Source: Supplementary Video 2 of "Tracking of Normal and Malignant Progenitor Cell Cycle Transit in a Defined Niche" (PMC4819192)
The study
The authors built a single lentiviral vector, Fucci2BL, carrying two fluorescent cell cycle reporters, and use it to follow live normal and chronic myeloid leukemia progenitors on a supportive stromal layer.

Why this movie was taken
It covers the normal cells: CD34+ progenitors selected from normal human peripheral blood, transduced with Fucci2BL and plated on adherent, irradiated SL/M2 stromal cells. mCherry-hCdt1(30/120) (red) marks G1 (and does not separate G0 from G1); mVenus-hGem(1/110) (green) marks S/G2/M; both together (yellow) mark G1/S. Four panels: top left, merge of channels 1, 2 and 3; top right, channel 1 (green); bottom left, channel 2 (red); bottom right, channel 3 (phase contrast). Time-lapse confocal imaging, 10x objective, one image every 15 min for over 30 h according to the methods; no clock is printed. Scale bar 50 µm. Identification rests on the caption and file order; no label in the frames names the cell type.

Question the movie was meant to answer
How do the red and green signals of individual normal progenitors behave over time on the stroma, and what does this say about their cell cycle timing?

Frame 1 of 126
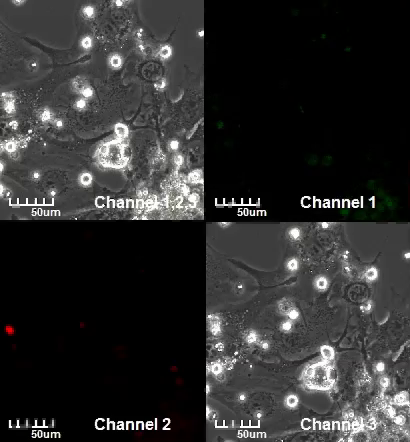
Small blood progenitors sit on a layer of SL/M2 stromal cells, which stand in for the marrow niche by offering contact and secreted factors. Irradiation is meant to stop the stroma dividing, so cycling should come mainly from the progenitors. In phase contrast the stromal cells are broad and thin with long processes and large nuclei, while the small, round, refractile cells on and between them are probably the CD34+ cells, with some dying cells among them.

Fucci2BL reads the cycle through protein destruction. SCF-Skp2 removes the Cdt1 fragment once S phase begins, so mCherry accumulates in G1; APC/C removes the geminin fragment from late mitosis through G1, so mVenus builds up through S/G2/M. The experiment asks how long single cells hold each state and when they switch.

At the start, one cell in a clump at the left margin carries strong mCherry, placing it in G1 or G0, and a few other round cells show it weakly. No cell has convincing mVenus: the faint signal in the large refractile cluster and in the granular, debris-rich area may be autofluorescence. Most round cells show neither reporter, probably because they are untransduced, express it weakly, have just divided or are dead, so dark cells cannot be staged.

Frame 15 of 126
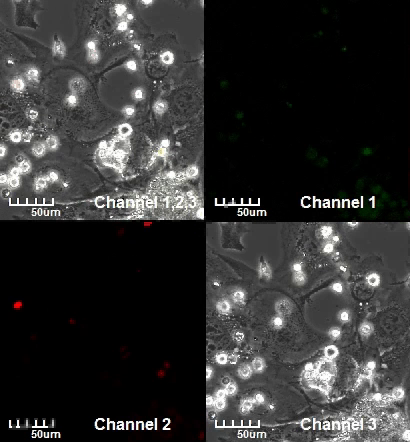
One progenitor is probably crossing from G1 toward S. A weakly mCherry-positive cell beside the granular, debris-rich patch begins to gain mVenus at about 2 h and brightens in every frame to 3.5 h, so both reporters now overlap in it. At G1/S, APC/C-Cdh1 is switched off, so geminin-based mVenus accumulates before SCF-Skp2 has cleared the Cdt1 fragment. Its mCherry has roughly doubled since the start, so the Cdt1 fragment is still accumulating. Bleed-through is unlikely, because its mVenus is too strong for so little mCherry, but autofluorescence from a dying cell could look similar. Loss of mCherry while mVenus keeps rising would support S-phase entry. A touching mCherry-positive neighbour gains no mVenus.

The strongly mCherry-positive progenitor on the left stays in G1 or G0 through about 3.5 h. A faint mVenus-channel signal, under a tenth of its mCherry, lies over it and is probably bleed-through. Another bright mCherry cell has appeared at the upper margin, probably by migrating in.

The progenitors roam the stroma and regroup, and more gather at lower left. Migration probably explains this, as no division is evident. The stromal cells extend and withdraw thin processes, so the niche itself is motile.

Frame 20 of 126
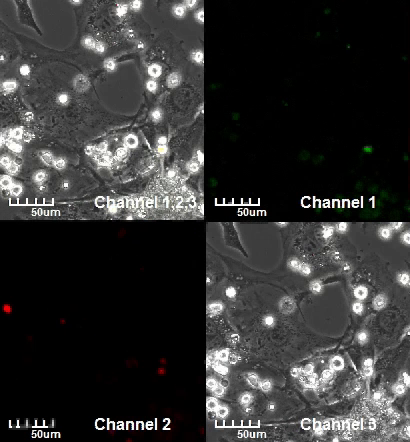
The candidate G1/S progenitor beside the debris-rich patch keeps building up mVenus: its signal rises steadily over about 75 minutes, while mCherry persists with no clear loss. A sustained rise in one cell fits continued APC/C-Cdh1 inactivation and argues against fixed autofluorescence, though a dying cell could still brighten. Without mCherry clearance, S-phase entry remains unproven. Its weaker mCherry neighbour gains no obvious mVenus, so the two are not moving in step.

The strongly mCherry-positive progenitor stays in G1 or G0 at about 4.75 h as it migrates toward the left margin. Its faint mVenus-channel signal travels with it without rising, so bleed-through or low background is more likely than a transition. The bright cell at the upper margin is lost within two frames, probably by migrating out, and cannot be timed.

Unlabelled round cells keep roaming along stromal edges, while the large refractile cluster loosens and individual cells become distinguishable, probably through rearrangement rather than division.

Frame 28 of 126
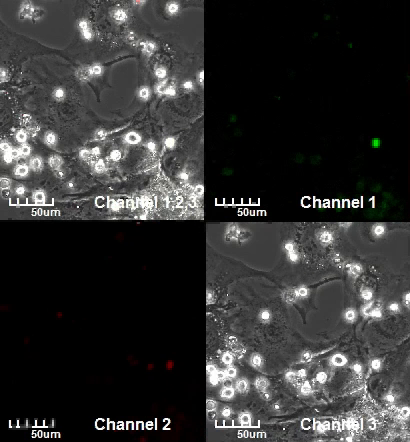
The candidate G1/S progenitor keeps accumulating mVenus through about 6.75 h, and its signal is now much the strongest in that channel, so geminin-reporter destruction by APC/C-Cdh1 probably remains off. Its mCherry has levelled off without clearly falling, and both reporters have overlapped for nearly 5 h, without the clearance expected once SCF-Skp2 targets the Cdt1 fragment in S phase. mCherry stays level while mVenus doubles, so mVenus bleed-through cannot be making the mCherry signal. A prolonged G1/S state or slow reporter clearance is likelier, although rising autofluorescence in a dying cell is not excluded. The cell stays compact and refractile. Its weak mCherry neighbour separates from it, still without clear mVenus.

The strongly mCherry-positive progenitor stays in G1 or G0 to at least 6.25 h, moving in and out across the left margin. Its fading there is therefore departure, not cycle exit. A bright mCherry cell also reappears at the upper margin, supporting migration as the cause of the earlier loss.

Unlabelled cells regroup beside the stromal gap, while one stromal process retracts and another extends into the gap.

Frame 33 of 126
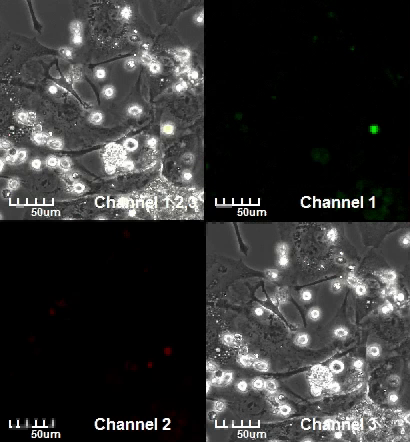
The candidate G1/S progenitor has begun to lose mCherry. Its mCherry falls by about a fifth between 6.75 and 8 h while mVenus stays high, which fits SCF-Skp2 starting to destroy the Cdt1 fragment at the entry to S phase. The loss is still gradual after roughly 6 h of overlap, so a slowly cleared reporter remains possible. The neighbour's mCherry holds steady, which argues against bleaching, and it still shows no clear mVenus. The candidate has crawled about 16 µm, briefly loosening its outline before rounding again, so a dying, autofluorescent cell is less likely.

A branched cell crawls in from the left margin and crosses the stroma within an hour, repeatedly recasting its processes. A faint, diffuse mCherry-channel signal travels with it, so it may be a transduced cell in G1 or G0, perhaps macrophage-like; whether it is the earlier bright cell from that margin is unclear. It touches a small round cell that has carried weak mCherry in place since the start.

At lower centre, a large granular body forms abruptly at about 7.75 h as a clear gap opens beside it. A contracting stromal cell or compacting cell cluster could explain this. Its faint, diffuse mVenus-channel glow is probably autofluorescence, not S/G2/M.

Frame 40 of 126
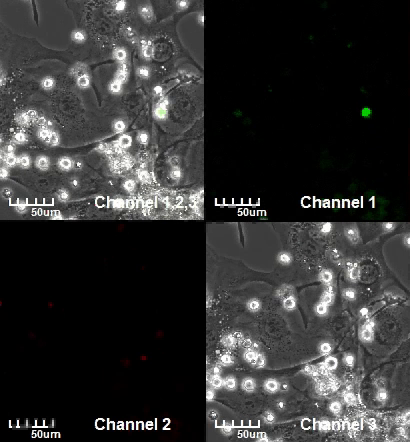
The candidate progenitor now appears to be in S phase. Its mCherry, about half its 6 h peak at 8.5 h, drops to a faint residue by 9.75 h while mVenus stays high and probably rises. This is the clearance expected when SCF-Skp2 destroys the Cdt1 fragment and APC/C-Cdh1 stays off. The neighbour keeps its mCherry, so bleaching or a general loss of signal is unlikely, and opposite trends in one cell weaken the bleed-through and autofluorescence explanations. The fall has been gradual, beginning about 5 h after mVenus appeared and spreading over some 3 h, so the two reporters have now overlapped for nearly 8 h and no single frame marks the start of S phase. The cell keeps moving along a stromal edge, touching other round cells, with no division visible.

The branched cell withdraws to the left by about 9 h with its faint mCherry-channel signal, while the weakly mCherry-positive round cell it had touched stays behind in G1 or G0.

The compact granular body loosens and spreads within about 30–60 minutes, and its mVenus-channel glow fades, which fits shape-dependent autofluorescence.

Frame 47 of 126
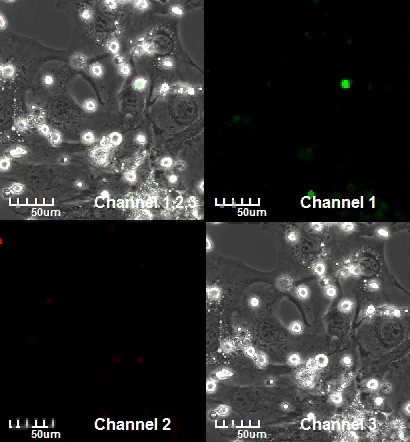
The mVenus-bright progenitor has completed its switch into S/G2/M: its mCherry residue sinks to background at about 11 h, and mVenus stays strong to 11.5 h. This supports sustained SCF-Skp2 destruction of the Cdt1 fragment with APC/C-Cdh1 off. Some mCherry was thus detectable for about 9 h after mVenus first appeared, though fading for the last 4 h. Its former neighbour keeps weak mCherry, so that cell remains in G1 or G0. The mVenus-bright cell leaves the contacts it had and moves nearly 40 µm net across the stroma, mostly before 11 h, then slows. It remains single and has not divided.

Two other mVenus-positive cells come into view near the lower margin. One shows at the very edge between about 9.75 and 10.75 h and leaves; the other is small and compact, unmasked from behind the panel caption by 11 h. Either may be in S/G2/M, but their earlier histories are unseen. A strongly mCherry-positive cell enters at the left margin and moves along it, possibly the earlier G1/G0 cell returning.

The granular body compacts again and its mVenus-channel glow returns, reinforcing shape-dependent autofluorescence. Nearby stroma opens a small, rounded gap at about 10.25 h, probably by local retraction.

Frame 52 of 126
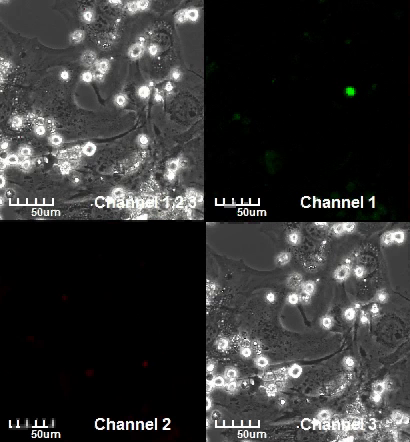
The mVenus-bright progenitor remains in S/G2/M at 12.75 h, nearly 2 h after its last mCherry disappeared. Its stable mVenus and absent mCherry suggest that APC/C has not yet begun destroying the geminin reporter. The cell shifts only about 10 µm net, so its earlier migration has slowed, and it remains single.

Several round progenitors keep weak mCherry as they move, with no mVenus gain, so they stay in G1 or G0. The strongly mCherry-positive cell at the left margin is lost at the field edge, most likely by leaving, so its loss cannot be scored as a cycle transition. The small, compact mVenus cell near the lower margin disappears only by slipping back behind the panel caption, so it too shows no transition.

The granular body travels about 35 µm across the stroma with its glow, and a weakly mCherry-positive round cell moves with it. A motile, perhaps macrophage-like cell or cluster now seems likelier than the contracting stromal cell I suggested. Dark, branched features appear and reshape within 15–30 minutes, probably thin processes or brief stromal gaps.

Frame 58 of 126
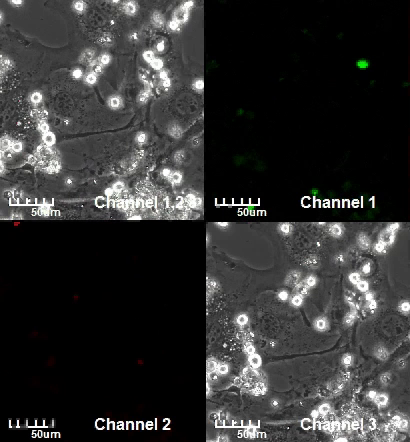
The tracked mVenus-bright progenitor is still in S/G2/M at 14.25 h, more than 3 h after its last mCherry vanished. Its strong mVenus shows that APC/C has not cleared the geminin reporter, and it remains one cell. It is also moving again, about 33 µm net, fastest just after 12.75 h, and it settles among round cells along a stromal edge. Its earlier slowing was therefore a pause, not evidence of approaching mitosis.

Weakly mCherry-positive round cells still hold their G1 or G0 signal without gaining mVenus. A strongly positive cell enters at the upper margin. A bright mVenus cell comes in at the lower margin by 13 h, perhaps the one glimpsed there before 11 h, and the small, compact mVenus cell comes out from behind the caption at 14.25 h. At the right margin another round cell enters at about 14 h with dim mVenus and no mCherry, so it is probably also in S/G2/M, expressing the reporter weakly.

The granular body keeps moving the same way, carrying its glow about 25 µm farther, and the weakly mCherry-positive round cell stays beside it. This strengthens the case for a motile cell or cluster with an adherent progenitor.

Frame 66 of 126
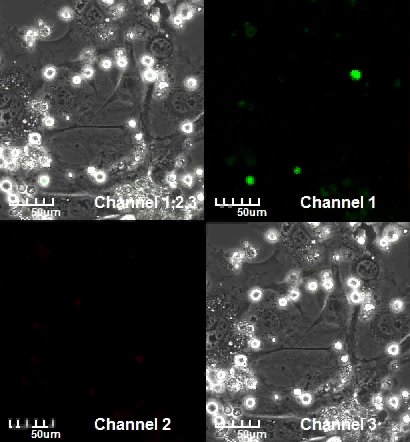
The tracked progenitor remains in S/G2/M at 16.25 h, about 5 h after its last mCherry disappeared. Its strong mVenus means APC/C has not yet cleared the geminin reporter. It shifts only about 14 µm net among its neighbours and stays one cell.

The two mVenus cells near the lower margin differ. One is a round, refractile cell that crawls about 30 µm inward with bright mVenus and no visible mCherry, so it is probably a second S/G2/M progenitor; part of its brightening is simply its arrival in the field. The other is small and compact, travelling a similar distance beside a larger round cell. Weak mCherry also overlaps its mVenus, and bright mVenus alone leaves no such signal in other cells, so G1/S or dying-cell autofluorescence remain possible. The dim mVenus cell near the right margin stays single and mCherry-negative, holding its probable S/G2/M state.

A granular body enters at upper left and glows diffusely in both channels, which fits broad autofluorescence better than G1/S. The strongly mCherry-positive cell at the upper margin leaves by 15 h, while weakly positive cells keep their G1 or G0 signal. The central stromal seam narrows, probably as neighbouring cells spread.

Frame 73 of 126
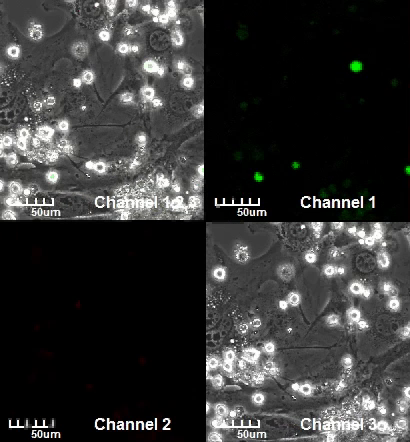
The tracked progenitor is still in S/G2/M at 18 h, about 7 h after its last mCherry vanished, so APC/C has not yet cleared the geminin reporter. Its mVenus stays strong over a slightly broader area, perhaps from cell growth or reporter build-up before mitosis, though spreading or a focus shift could look the same. It moves only about 10 µm net, briefly touches other round cells and does not divide.

The lower-margin S/G2/M progenitor also keeps bright mVenus without mCherry. Another mVenus-positive round cell reaches the right margin at about 17 h and stays there; it is probably in S/G2/M, with its earlier history unseen. The dimmer mVenus cell farther up that side holds its signal.

The small double-positive cell stays beside its larger partner with both signals little changed, so it gives no evidence of S-phase entry. Other weakly mCherry-positive cells are equally small and compact and gain no mVenus; the first progenitor's old neighbour has dimmed to about half its early mCherry. They may be resting in G1 or G0, but some could be shrunken, dying cells, and slow bleaching may contribute. Brief dark gaps near 17.5 h show continuing stromal remodelling.

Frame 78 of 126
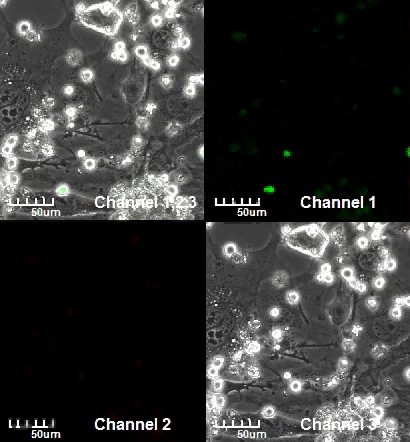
The tracked progenitor divides. Its single mVenus signal at 18 h becomes two smaller, adjacent signals at 18.25 h, over two touching round cells. Both daughters dim together by 18.5 h and are essentially dark by 18.75 h, as expected when APC/C destroys the geminin reporter at mitotic exit. The other mVenus cells stay bright, which argues against a general signal loss. Two very faint mCherry spots lie over the still-adjacent daughters by 19.25 h, probably the Cdt1 reporter returning in G1, but near background. Division came about 7 h after the last mCherry, 11 to 12 h after mCherry began to fall, and roughly 16 h after mVenus onset. The broader signal at 18 h therefore probably reflected preparation for mitosis.

The lower-margin cell remains in S/G2/M, and the small double-positive cell still shows no transition. The right-margin mVenus cell slips out of view and returns.

Dark branched features spread and reshape beside the debris-rich cluster from 18.75 h, probably stromal gaps or processes. At the upper margin a large, bright-edged body forms within one interval, probably a stromal cell contracting or detaching.

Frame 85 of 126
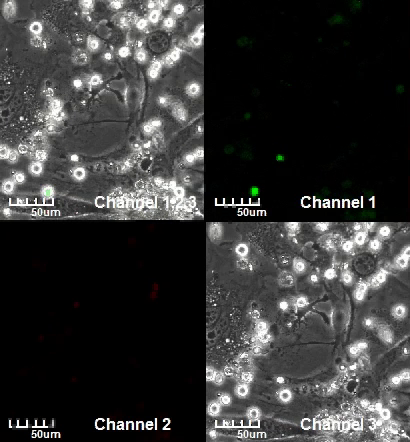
Both daughters are now established in G1. The pair that went dark after division regains mCherry: the two adjacent spots, near background at 19.25 h, brighten gradually to 21 h over two touching round cells, with no mVenus. With APC/C active and SCF-Skp2 low, the Cdt1 fragment can accumulate again. The near-synchronous return supports the earlier division and shows both daughters are alive, though G0 cannot be excluded.

The right-margin mVenus cell may also have left mitosis. Its mVenus is gone at 19.75 h, yet a round cell still sits at that spot, and by 20.75 h two touching, mVenus-negative cells have crawled in from there. Division at the margin with APC/C destroying the geminin reporter would fit, but the split itself is out of view, so mCherry returning in both would be the test.

The lower-margin progenitor stays in S/G2/M, crawling about 17 µm as a single, strongly mVenus-positive cell. The small double-positive cell and its larger partner shift together without a transition.

The bright-edged body rounds up, becomes lobed and flattens away by 20–20.5 h, suggesting a contracted cell respreading rather than dying. The dark branched form travels among round cells while recasting its arms, so I now favour a motile, perhaps macrophage-like cell over stromal gaps.

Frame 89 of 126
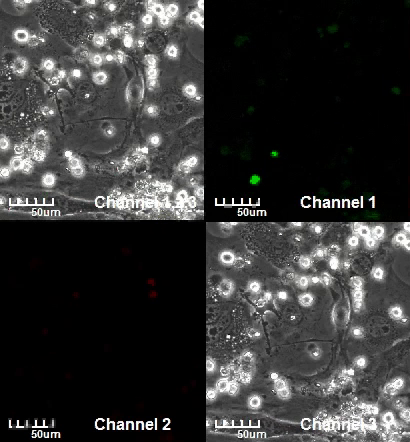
Both daughters move further into G1 or remain in G0. Their mCherry rises again from 21 to 22 h with no mVenus, as expected while APC/C stays active and the Cdt1 fragment is not being destroyed. They stay side by side along a stromal edge, in a short column with another round cell, so division has not yet sent them separate ways.

The touching pair that came in from the right margin gains mCherry in both cells from about 21.5 h, just under 2 h after the mVenus cell there went dark. A shared return to G1 makes them its probable daughters.

The lower-margin progenitor remains in S/G2/M as it crawls about 13 µm, single and without mCherry. Its broader mVenus signal could precede mitosis, as in the first cell, but spreading or focus could explain it. The small double-positive cell shows no transition. Its larger, unlabelled partner probably divides at 21.75 h: one round cell is replaced within 15 minutes by two smaller touching cells that persist to 22 h, with no other cell near enough to have joined.

The branched cell crosses the stroma at roughly 2–3 µm/min between 21.25 and 21.75 h, then thins into slender arms by 22 h. That fast amoeboid movement supports a migrating blood-derived cell, perhaps flattened against or under the stroma.

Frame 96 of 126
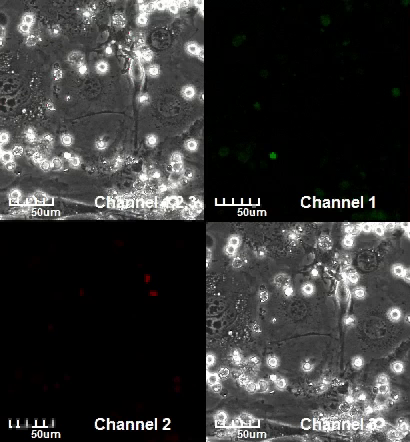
The lower-margin progenitor divides. Its mVenus stays strong to about 23 h, becomes elongated and two-lobed at 23.25 h, lies over two touching round cells and has dimmed sharply by 23.5 h, and is gone by 23.75 h. That is the rapid loss expected when APC/C destroys the geminin reporter, and it resembles the first division. At 23.75 h faint mCherry already shows over both cells, so the daughters are probably entering G1. The small double-positive cell keeps its mVenus nearby, so general signal loss is unlikely. Bright mVenus had been in view since about 13 h, so its S/G2/M lasted at least 10 h.

The pair from the right margin keeps its mCherry without mVenus, so both remain in G1 or G0. The unlabelled partner's two daughters move apart.

The first cell's daughters remain in G1 or G0, their mCherry still rising about 5.5 h after division. They begin to part, from roughly 14 to 19 µm, beside the spindle-shaped stromal cell, whose lower processes draw together into one slender extension.

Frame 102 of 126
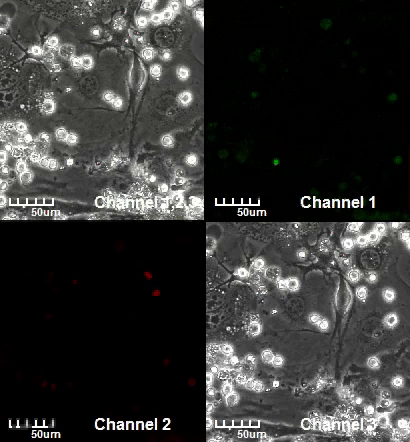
A daughter of the right-margin cell is probably reaching G1/S. The two sisters, weakly mCherry-positive, separate as they migrate, and the one nearer the margin gains mVenus from about 24.25 h, which by 25.25 h matches its own rising mCherry. That is far more than bleed-through would give, so APC/C-Cdh1 has probably switched off about 4.5 h after it cleared the mother's mVenus. Later mCherry loss is still needed. Its sister shows no mVenus.

The first progenitor's daughters stay in G1 or G0 at 25.25 h, about 7 h after division, with strong mCherry, no more mVenus than bleed-through would give, and a gap that has widened to about 23 µm.

The second divider's daughters, followed side by side from their split, slowly regain mCherry in the lower-left crowd, with no mVenus, so both are in G1 or G0. The small double-positive cell shows no transition.

The dark branched cell stretches across the stroma, contracts and reaches the upper left, over 100 µm in about 1.25 h, further supporting amoeboid migration. Two unlabelled round cells meet along the spindle-shaped stromal cell's lower process and move off as a touching pair. Both were visible beforehand, so contact is likelier than division.

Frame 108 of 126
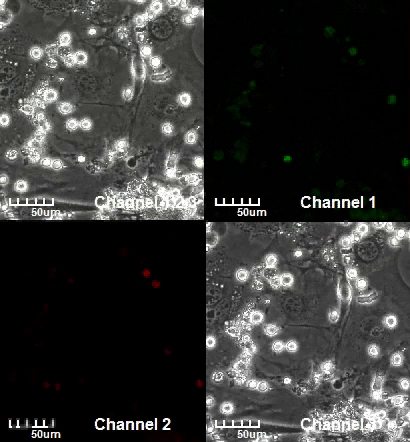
The first progenitor's upper daughter now appears to approach S phase. Its mVenus, at the bleed-through level until 25.5 h, starts to climb at about 25.75 h, some 7.5 h after division, and by 26.75 h it clearly overlaps strong mCherry. Switching off APC/C-Cdh1 would let the geminin reporter accumulate before the Cdt1 fragment is cleared. Its sister keeps mCherry without a comparable rise, so they may be losing synchrony. The sisters come back to about 17 µm apart, so their separation was temporary. mCherry loss must still confirm S-phase entry.

The right-margin daughter slips out of the field around 26.25–26.5 h and returns with stronger mVenus and persistent mCherry, strengthening the G1/S reading. Its sister still holds mCherry alone, so this pair is out of step too. The small double-positive cell moves about 12 µm without a transition.

The second divider's daughters stay paired at lower left and their mCherry keeps rising without mVenus, as in early G1. The dark branched cell disappears from the upper left by about 26 h, probably by leaving.

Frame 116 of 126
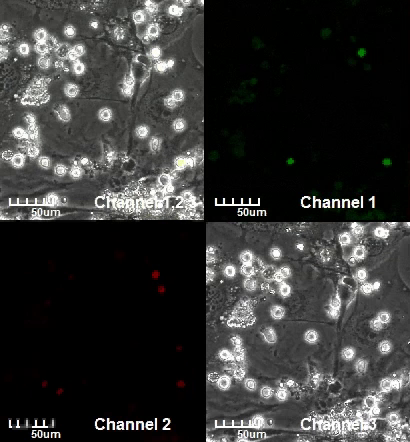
The first progenitor's upper daughter is probably at G1/S. Its mVenus climbs steadily to 28.75 h while mCherry stays strong, as expected with APC/C-Cdh1 off before SCF-Skp2 clears the Cdt1 fragment. Its sister, about 18–20 µm away, keeps mCherry with mVenus barely above bleed-through, so the sisters are now clearly out of step. The upper daughter's overlap is about 3 h so far; its mother went roughly 5 h before her mCherry began to fall.

The right-margin daughter crawls about 20 µm inward with bright mVenus and persistent mCherry, now a firmer G1/S cell, but without S-phase clearance. Its sister stays mCherry-positive and gains almost no mVenus.

The dim mVenus cell near the right side divides. Still single at 27.25 h, it is replaced by two touching cells at 27.5 h as its mVenus disappears, fitting APC/C destruction of the geminin reporter. It had carried mVenus without mCherry since entering at about 14 h, its signal slowly doubling, so its S/G2/M lasted at least 13 h. The pair stays together without clear mCherry, so return to G1 is unconfirmed.

The second divider's daughters part from about 13 to 19 µm, with mCherry still rising; the small double-positive cell shows no transition.

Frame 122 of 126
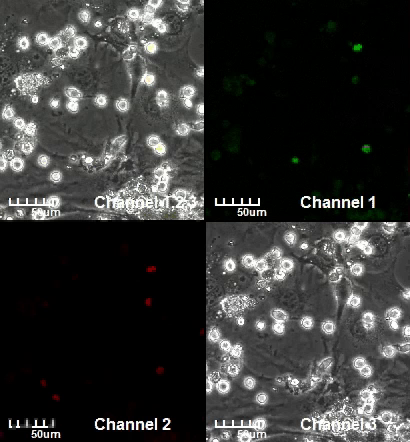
The first progenitor's daughters may be following each other toward S phase, with the lower one about 3 h behind. The lower daughter's mVenus, close to the bleed-through level until now, starts to rise at about 29 h and is distinct by 30 h while its mCherry persists, as expected if APC/C-Cdh1 is switching off; the rise is still weak and short. The upper daughter keeps strong mVenus and mCherry, an overlap of about 4.5 h without evident Cdt1-reporter clearance, so S-phase entry remains unconfirmed. The sisters part from about 18 to 37 µm as the lower one crawls along the spindle-shaped stromal cell.

The right-margin daughter migrates nearly 30 µm farther inward, still double-positive about 6 h after its mVenus appeared. It meets an unlabelled round cell; because only one carries reporter, this looks like contact rather than division. Its sister shows at most a trace of mVenus over its mCherry.

The dim cell's two daughters stay together without clear mCherry, and the second divider's daughters keep their G1 or G0 signal. The small, compact double-positive cell has shown no transition for about 16 h while both its signals slowly fade, making autofluorescence from a dying cell more plausible than prolonged G1/S.

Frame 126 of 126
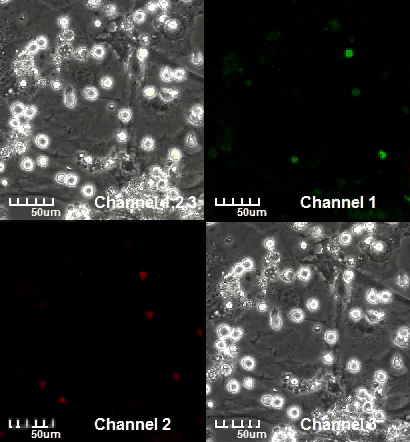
By the last frame, at 31.25 h, both daughters of the first progenitor are probably at G1/S. The lower daughter's mVenus has risen for about 2 h, supporting APC/C-Cdh1 inactivation roughly 3 h after the same switch in its sister. The upper daughter has now held both reporters for about 5.5 h, slightly past the point where its mother's mCherry began to fall. Its own mCherry slips a little over the last hour, too little to call, so the movie ends before S-phase entry can be confirmed. The sisters are about 45 µm apart, the upper one against the spindle-shaped stromal cell.

The right-margin daughter remains double-positive and leaves the unlabelled round cell, confirming contact rather than division. Its sister gains faint mVenus over weak mCherry, perhaps starting the same switch more than 5 h later. The second divider's daughters part further without gaining mVenus, still in G1 or G0 about 8 h after dividing. An unlabelled cell near the stromal process repeatedly rounds and flattens within 15 minutes, consistent with amoeboid movement.

Only one progenitor was followed from G1/S through division to its daughters' next probable G1/S, so these timings describe a single lineage.

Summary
CD34+ progenitors crawl over a remodelling stromal layer while Fucci2BL reports protein destruction. SCF-Skp2 removes the Cdt1 fragment in S phase, and APC/C removes the geminin fragment from late mitosis through G1. One progenitor, weakly mCherry-positive at first, gained mVenus from about 2 h. Its mCherry peaked near 6 h, began to fall by about 7 h, was half gone by 8.5 h and reached background at about 11 h, while mVenus stayed high. It divided at about 18.25 h, and both daughters were dark by 18.75 h. Their mCherry returned from about 19.25 h, and was clear by 21 h. mVenus began to rise in one daughter at about 25.75 h and in its sister at about 29 h. Both were still double-positive at 31.25 h, without confirmed S-phase entry. Two other mVenus-positive cells divided, at about 23.25–23.5 and 27.5 h, and a third probably did at the right margin near 19.75 h, its presumed daughters regaining mCherry together. One unlabelled cell probably divided at 21.75 h. Other mCherry-positive cells showed no transition while in view, and many round cells carried no detectable reporter.

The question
The movie answers partly. In one lineage the reporters follow the expected order: mCherry, both, mVenus alone, division with rapid mVenus loss, then mCherry again (frames 1–28, 28–45, 45–73, 73–78, 78–96). mVenus onset came about 16 h before division, the start of mCherry loss 11 to 12 h before, and the mVenus-only state lasted about 7 h. From division to renewed mVenus took about 7.5 h in one daughter and 11 h in the other (frames 104–126), so mVenus onset recurred after roughly 24 and 27 h, somewhat longer than the 20–22 h average for later cycles of cord-blood CD34+ cells without stroma [PMC5531424]. The dim cell spent at least 13 h in S/G2/M and the lower-margin cell at least 10 h. The starting G1 and both daughters' S-phase entry are not captured. One lineage followed from G1/S to G1/S, cells crossing the field edge, unlabelled cells and autofluorescence prevent a population estimate, and G0 cannot be separated from G1. No leukemic cells are shown for comparison.

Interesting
The mother showed both reporters for about 9 h, with mCherry fading over the last 4 h, and one daughter had done so for 5.5 h when the movie ended. This could be a long G1/S or slow Cdt1-reporter clearance running into S phase. The overlap is fairly certain, but its cause is not. A PCNA reporter, or an EdU pulse with fixation and relocation of the tracked cells, would show when replication begins.

The sisters regained mCherry almost together, but their mVenus onsets differed by about 3 h. In the probable right-margin pair, one sister gained mVenus at about 24.25 h and the other showed only a trace near the end. Unequal inheritance, different stromal contacts or chance could explain this. Confidence is moderate for the delay and low for its cause. Tracking many sister pairs with and without stroma would test it.

A dark, branched cell crossed over 100 µm in about 1.25 h while reshaping its arms. It may be a macrophage-like cell flattened on or under the stroma. Its motility is fairly clear, but its identity is a guess. Live CD14 staining and z-stacks would help, as would stroma without progenitors.

